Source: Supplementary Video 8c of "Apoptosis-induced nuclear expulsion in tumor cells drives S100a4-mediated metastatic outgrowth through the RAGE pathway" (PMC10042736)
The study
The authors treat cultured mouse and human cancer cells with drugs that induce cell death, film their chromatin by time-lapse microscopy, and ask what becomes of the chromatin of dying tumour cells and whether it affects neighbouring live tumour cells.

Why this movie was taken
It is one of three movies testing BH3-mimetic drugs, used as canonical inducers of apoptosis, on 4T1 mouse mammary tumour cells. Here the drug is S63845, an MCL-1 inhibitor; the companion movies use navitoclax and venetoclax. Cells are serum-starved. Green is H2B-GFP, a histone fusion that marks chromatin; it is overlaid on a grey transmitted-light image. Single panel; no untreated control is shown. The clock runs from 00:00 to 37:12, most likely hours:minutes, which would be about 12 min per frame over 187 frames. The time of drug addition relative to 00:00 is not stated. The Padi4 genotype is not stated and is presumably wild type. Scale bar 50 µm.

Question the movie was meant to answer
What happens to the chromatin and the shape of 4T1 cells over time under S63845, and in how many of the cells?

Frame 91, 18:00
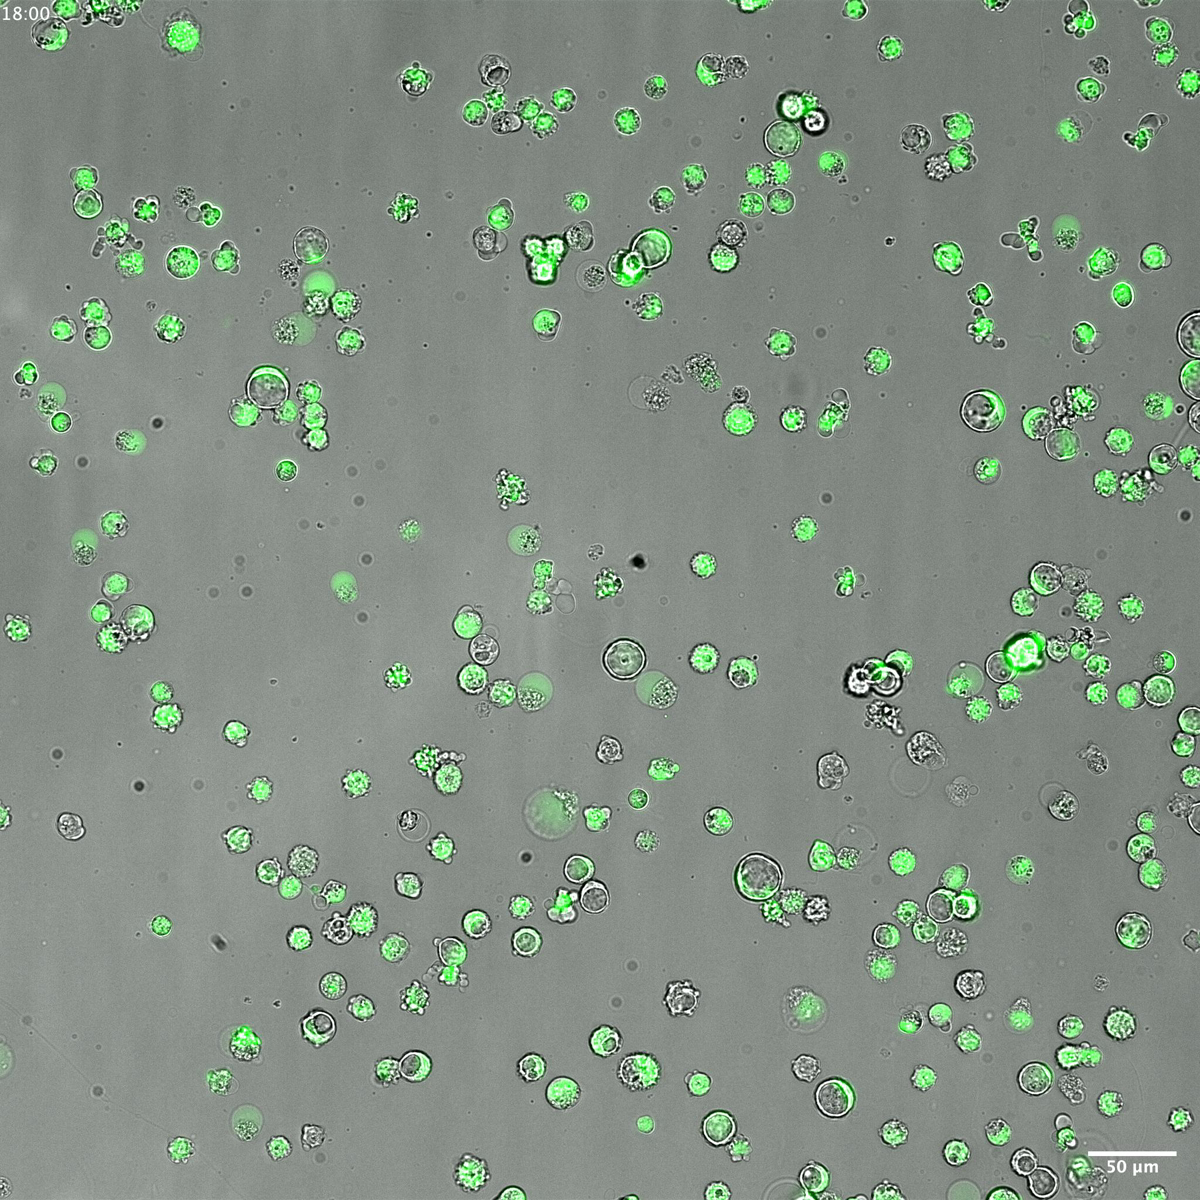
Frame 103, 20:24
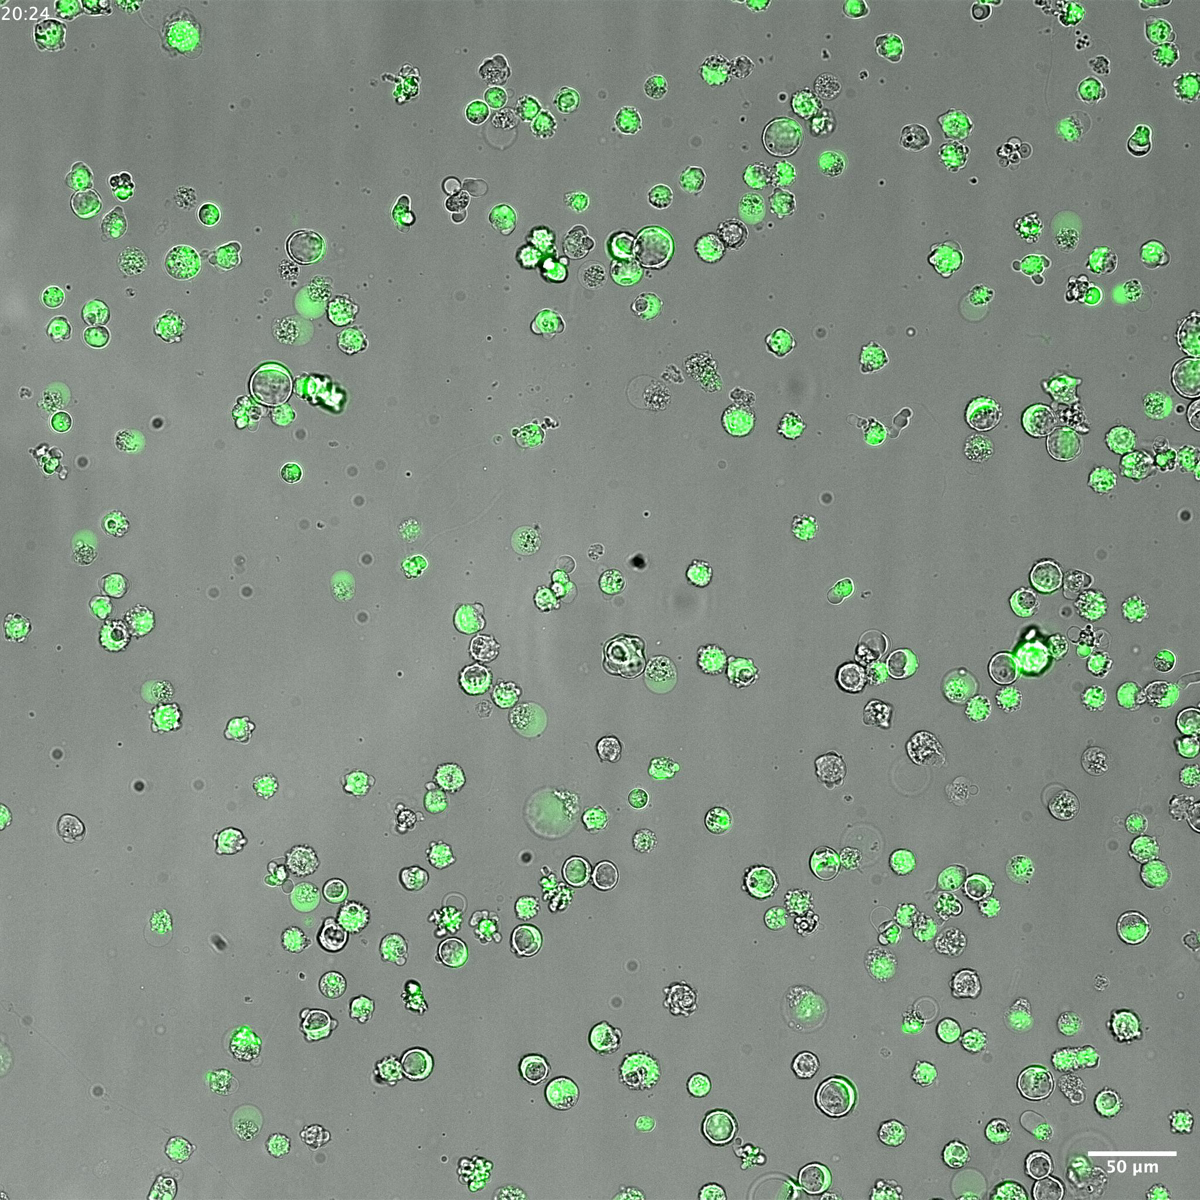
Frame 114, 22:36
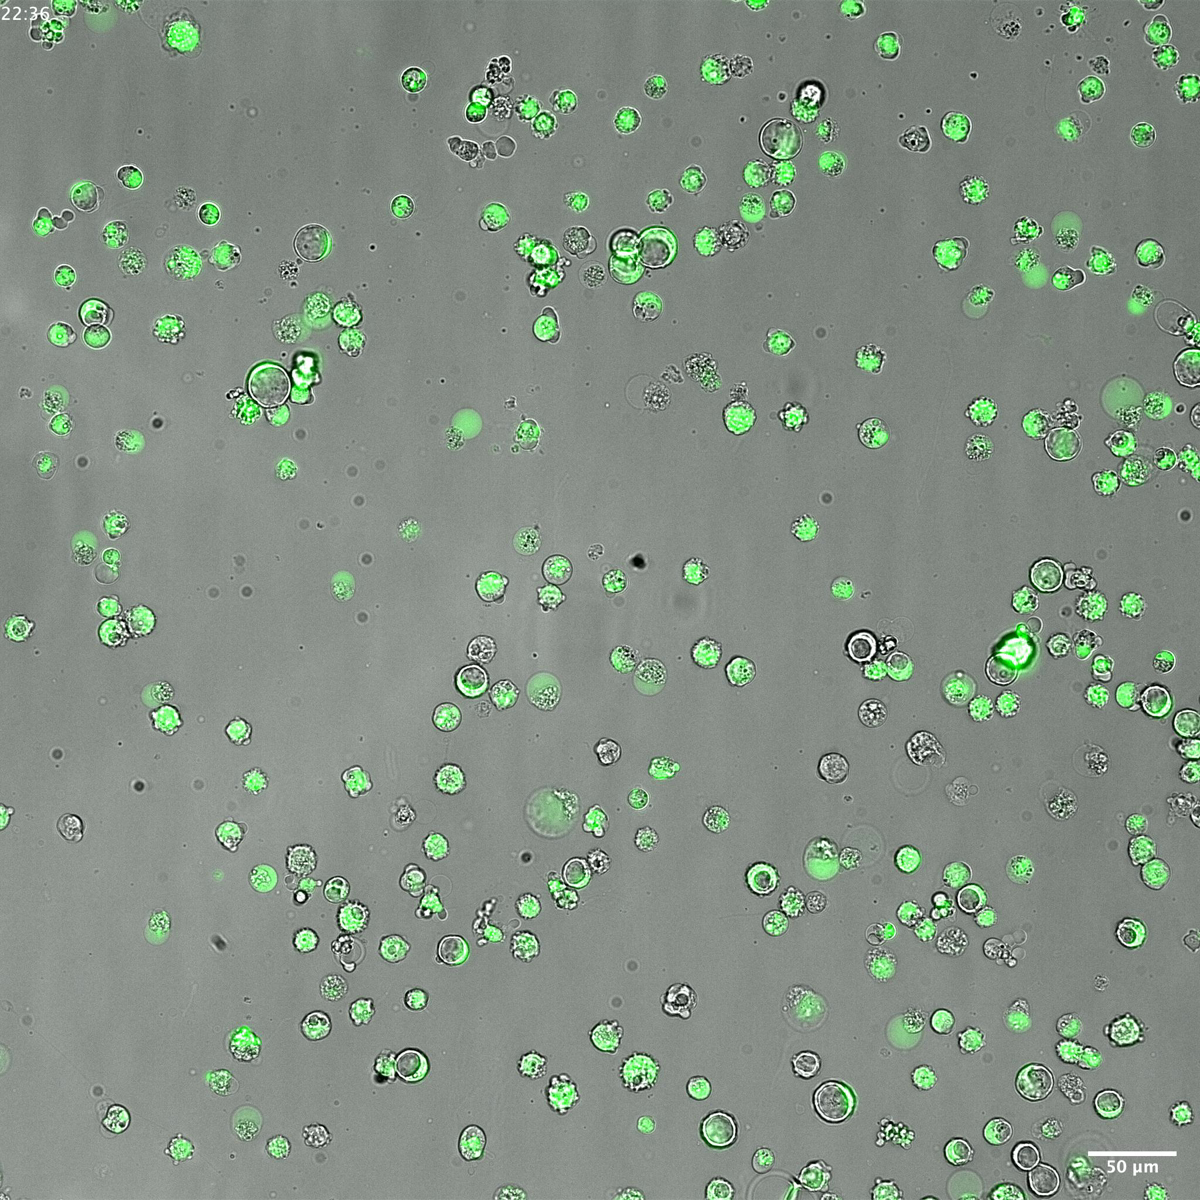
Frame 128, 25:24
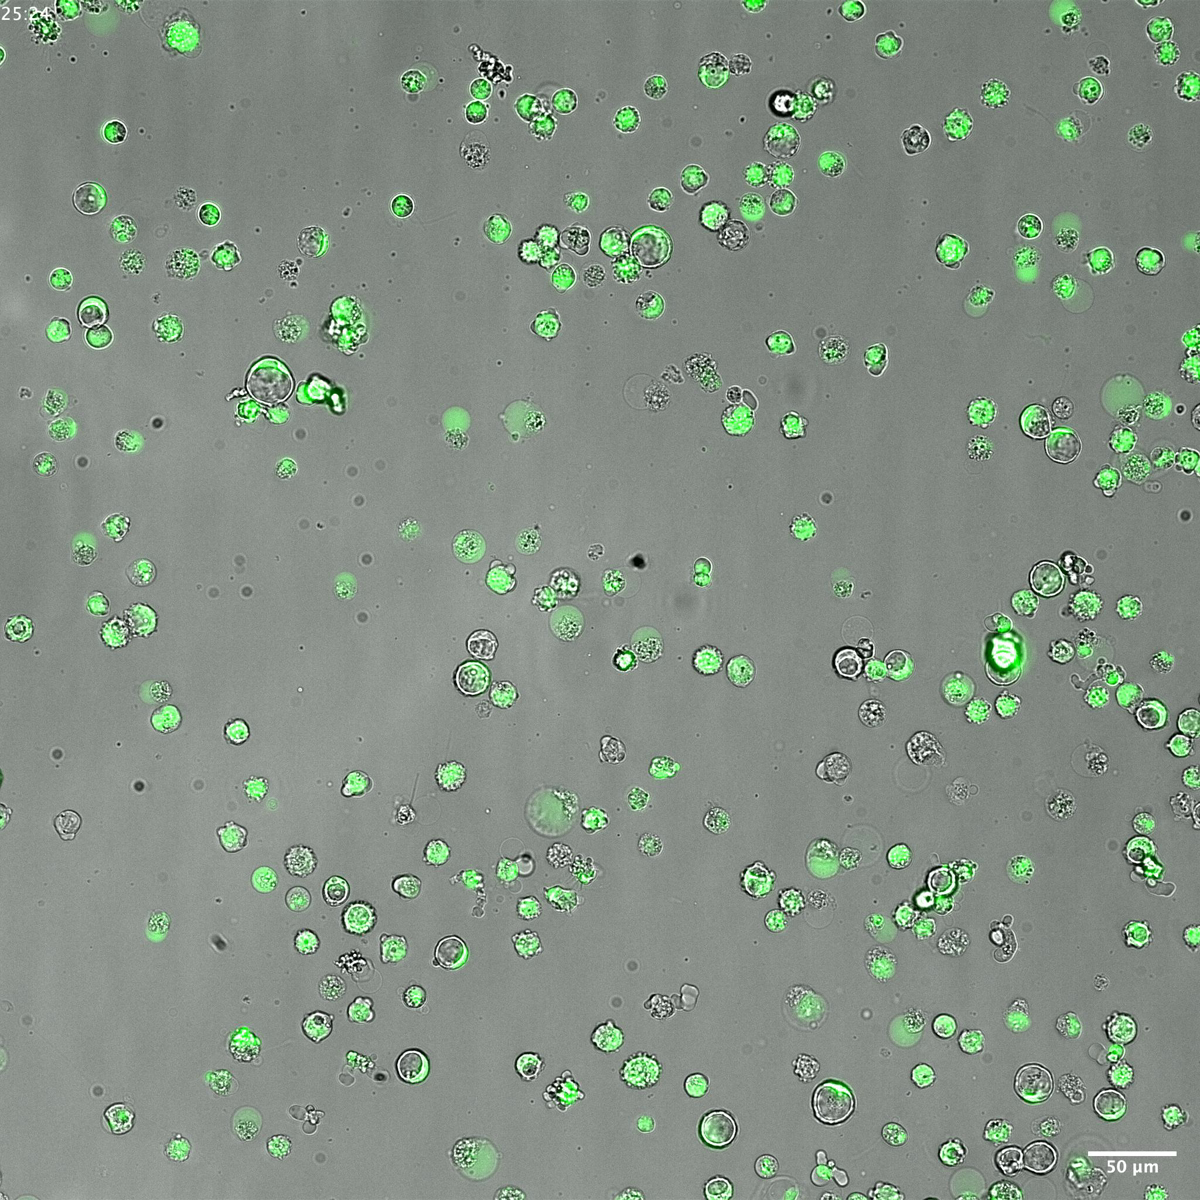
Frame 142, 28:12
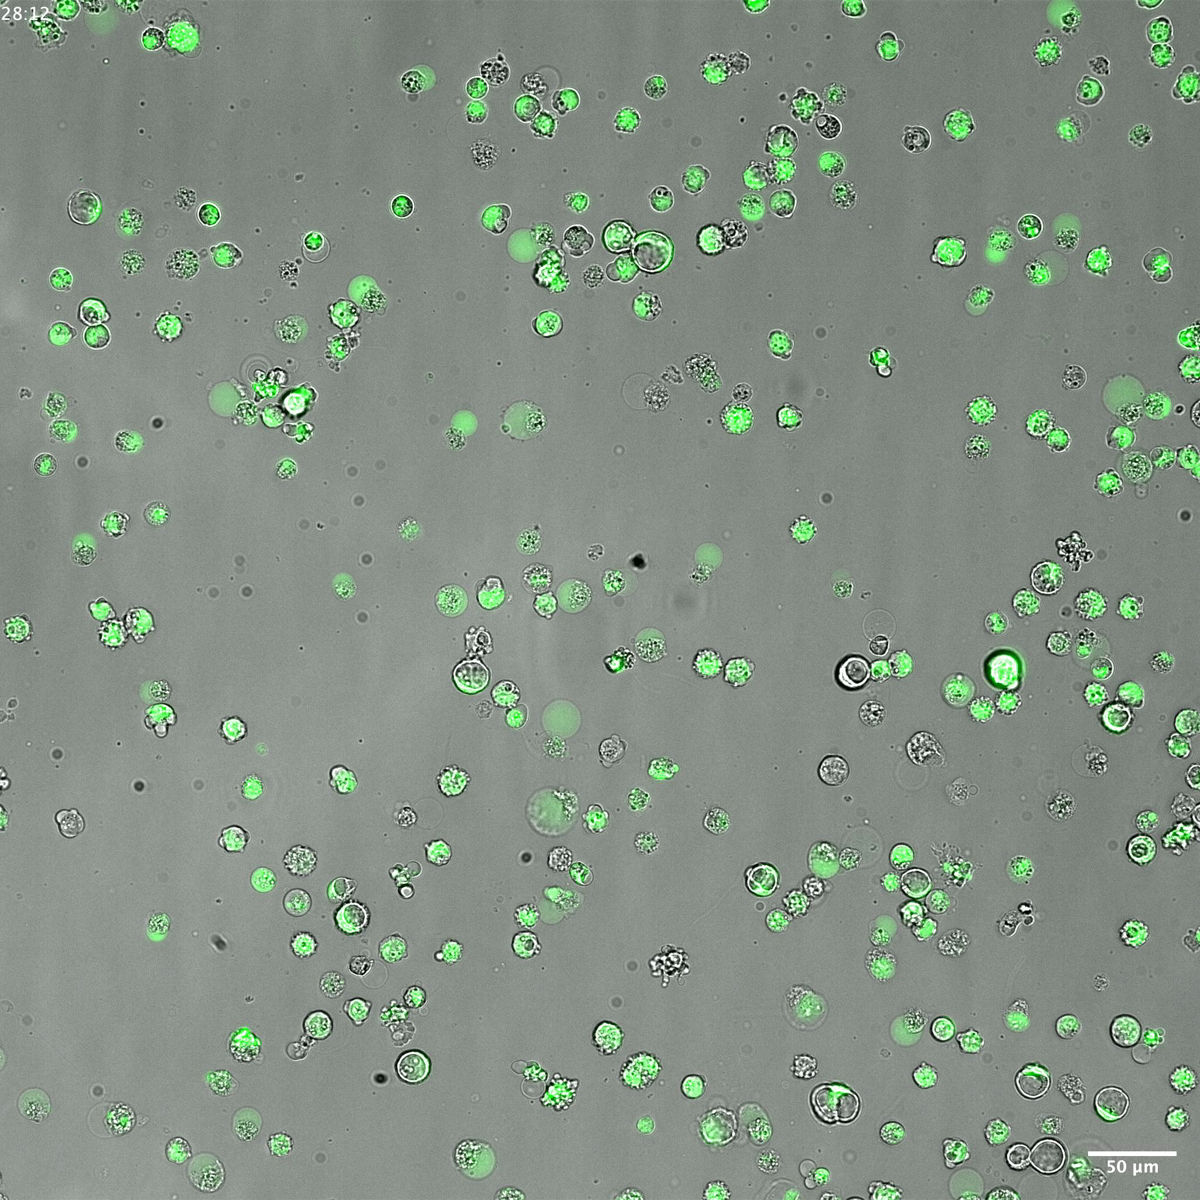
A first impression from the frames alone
A giant cell contracts, stays compact for about half a day, and only then breaks into apoptotic-type lobes. Seen: this cell is large and bright from the first frame. It is knobbly to about frame 80, then intensely bright with a dark rim from frame 86 until about frame 139. The rim is weaker at 144-149. It becomes lobed at 155 and is ragged with lumped H2B-GFP from 158-165 to the end. This reverses the order inferred in the notes (blebbing, quiet shrinkage, release): the long compact stage comes before fragmentation, and no even lobe forms by the end. Inference: a polyploid cell, or several cells packed together, may hold a larger reserve of anti-apoptotic proteins or have stalled caspase activation. Its chromatin would then be partitioned rather than expelled. Cell size or ploidy could help choose between fragmentation and expulsion.

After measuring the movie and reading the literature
Large cell blebs for hours, then fragments late
One large tumour cell stayed rounded, dark-rimmed and blebbing for about 15 hours, partly because it climbed onto a neighbour, and then fragmented like an apoptotic cell; other large cells in the films died early or not at all, so nothing here shows that size sets the delay.

The first reader saw a giant cell stay compact, bright and dark-rimmed for half a day before breaking into lobes, and suggested a polyploid cell with stalled apoptosis. What could not be tested comes first: one focal plane, no caspase or membrane dye, and green too saturated to measure DNA content.

The object is real and continuous, and breaks up at frames 157-163, about 31-32 h. Its earlier phase needs correction. The rim darkens from about frame 68 while the cell merely touches its neighbours; from 111 to 141 a ballooned neighbour's sharp outline shows beneath it, and from 143 to 159 another cell does. So lifting above focus is shown for only part of the phase; rounding into a tall, refractile, blebbing shape must account for the rest. The green area is 18.9 µm across at frames 12-25, 16.2 µm on the neighbour, and 18.2 µm just before fragmentation: no lasting contraction. The glow is largely transmitted light, because grey rises while green-minus-grey falls. Blebs keep moving. That the cell was alive until 31 h is my inference.

A navitoclax giant repeats the sequence: dark-rimmed, blebbing for some 15 h, fragmenting near frame 164, with no cell beneath it and modest shrinkage. That repeat counts against a pure focus artefact.

The size hypothesis is not supported. Of seven large cells picked by eye in three movies, two died late after long blebbing, four died by about frame 70, and one was intact at 37 h. One early death was a larger cell than this one. Of ten median-sized cells, one changed at about frame 45-53, four broke up at 75-105, two at 180-187, and three showed no clear break-up; two blebbed for many hours first. With such counts a weak size effect cannot be excluded.

Partition rather than expulsion cannot be judged here. Follow-up after break-up is 4.8-6 h; one median cell took 5.6-7 h to form its lobe, but the navitoclax giant was faster. Three large cells kept bright lumps and one dispersed its GFP.

The order is no reversal: the paper reports apoptotic bodies and fragmentation before expulsion, and its figures that I opened do not sort by size. Polyploid giant cells and variable death times are known topics.

Conclusion: one ordinary late apoptosis after long rounding and blebbing, partly out of focus. Neither ploidy nor stalled caspases is shown.

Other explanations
1. Polyploidy or stalled caspases delays death (about 10%). For: 2 of 7 large cells followed in three movies (this one, about 157; navitoclax, about 164) blebbed long and fragmented late, and the navitoclax one is the largest. Against: 4 of 7 broke up or blebbed terminally by about frame 70 (S63845 about 15 and 40-48, the latter the larger cell of about 25 µm; venetoclax two at about 55-70); 1 of 7 had not by 187. Ploidy not measurable.
2. A real post-commitment shrunken stage (about 10%). For: navitoclax giant shrinks modestly. Against: here size recovers and blebs stay mobile. No caspase readout.
3. Several cells packed, or a different late cell (about 5%). A separate cell is seen beneath at 143-159; the giant keeps one outline and is continuous through 154-164. A multinucleate or fused origin is not excluded.
Side claim, 'chromatin is partitioned, not expelled' (cannot tell): 3 of 7 large cells (S63845 two, venetoclax one) keep bright lumps to the end long after death; 1 of 7 (venetoclax) swells with dispersed GFP; 1 of 7 (navitoclax) puts GFP into a lobe within a few hours; 1 of 7 never broke up; the seventh is this cell. It has only 4.8-6 h of follow-up. One median cell took about 5.6-7 h to form its lobe, so absence here is borderline, whereas the navitoclax giant was faster, which weakens the follow-up excuse.

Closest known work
Nearest opened: PMC10042736 (source; text passages and figures). Same cells and drug; fragmentation before expulsion. Left over: one single-cell case of a long blebbing phase before it.
PMC10380821 (opened, passages): review of polyploid giant cancer cells as therapy-resistant survivors. Differs: long-term survival; no half-day compact stage in the passages read.
PMC5785974 (abstract opening only): HeLa clones vary in time to death under TRAIL with mitochondrial content. Same: variable delay. Differs: stimulus and measure.
PMC4490561 (abstract opening only): apoptotic disassembly in monocytes by time-lapse.
No title or abstract opening returned described this sequence; that is a limited search.

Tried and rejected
GFP as ploidy proxy: saturated composite, merged neighbours. Automatic choice of the largest cells: mostly clusters, so seven large cells were picked by eye. A check returned two montages without printed numbers; sizes recovered in a check. Some automatic tracks lost or swapped cells and were not scored after loss. Centroid path as a sign of life: rejected, it peaks after fragmentation. Lifting as sole cause of the dark rim: rejected. 'Artefact' as the label for the whole finding: withdrawn, since the phase before overlap and the fragmentation are real. Movie 7c unusable.

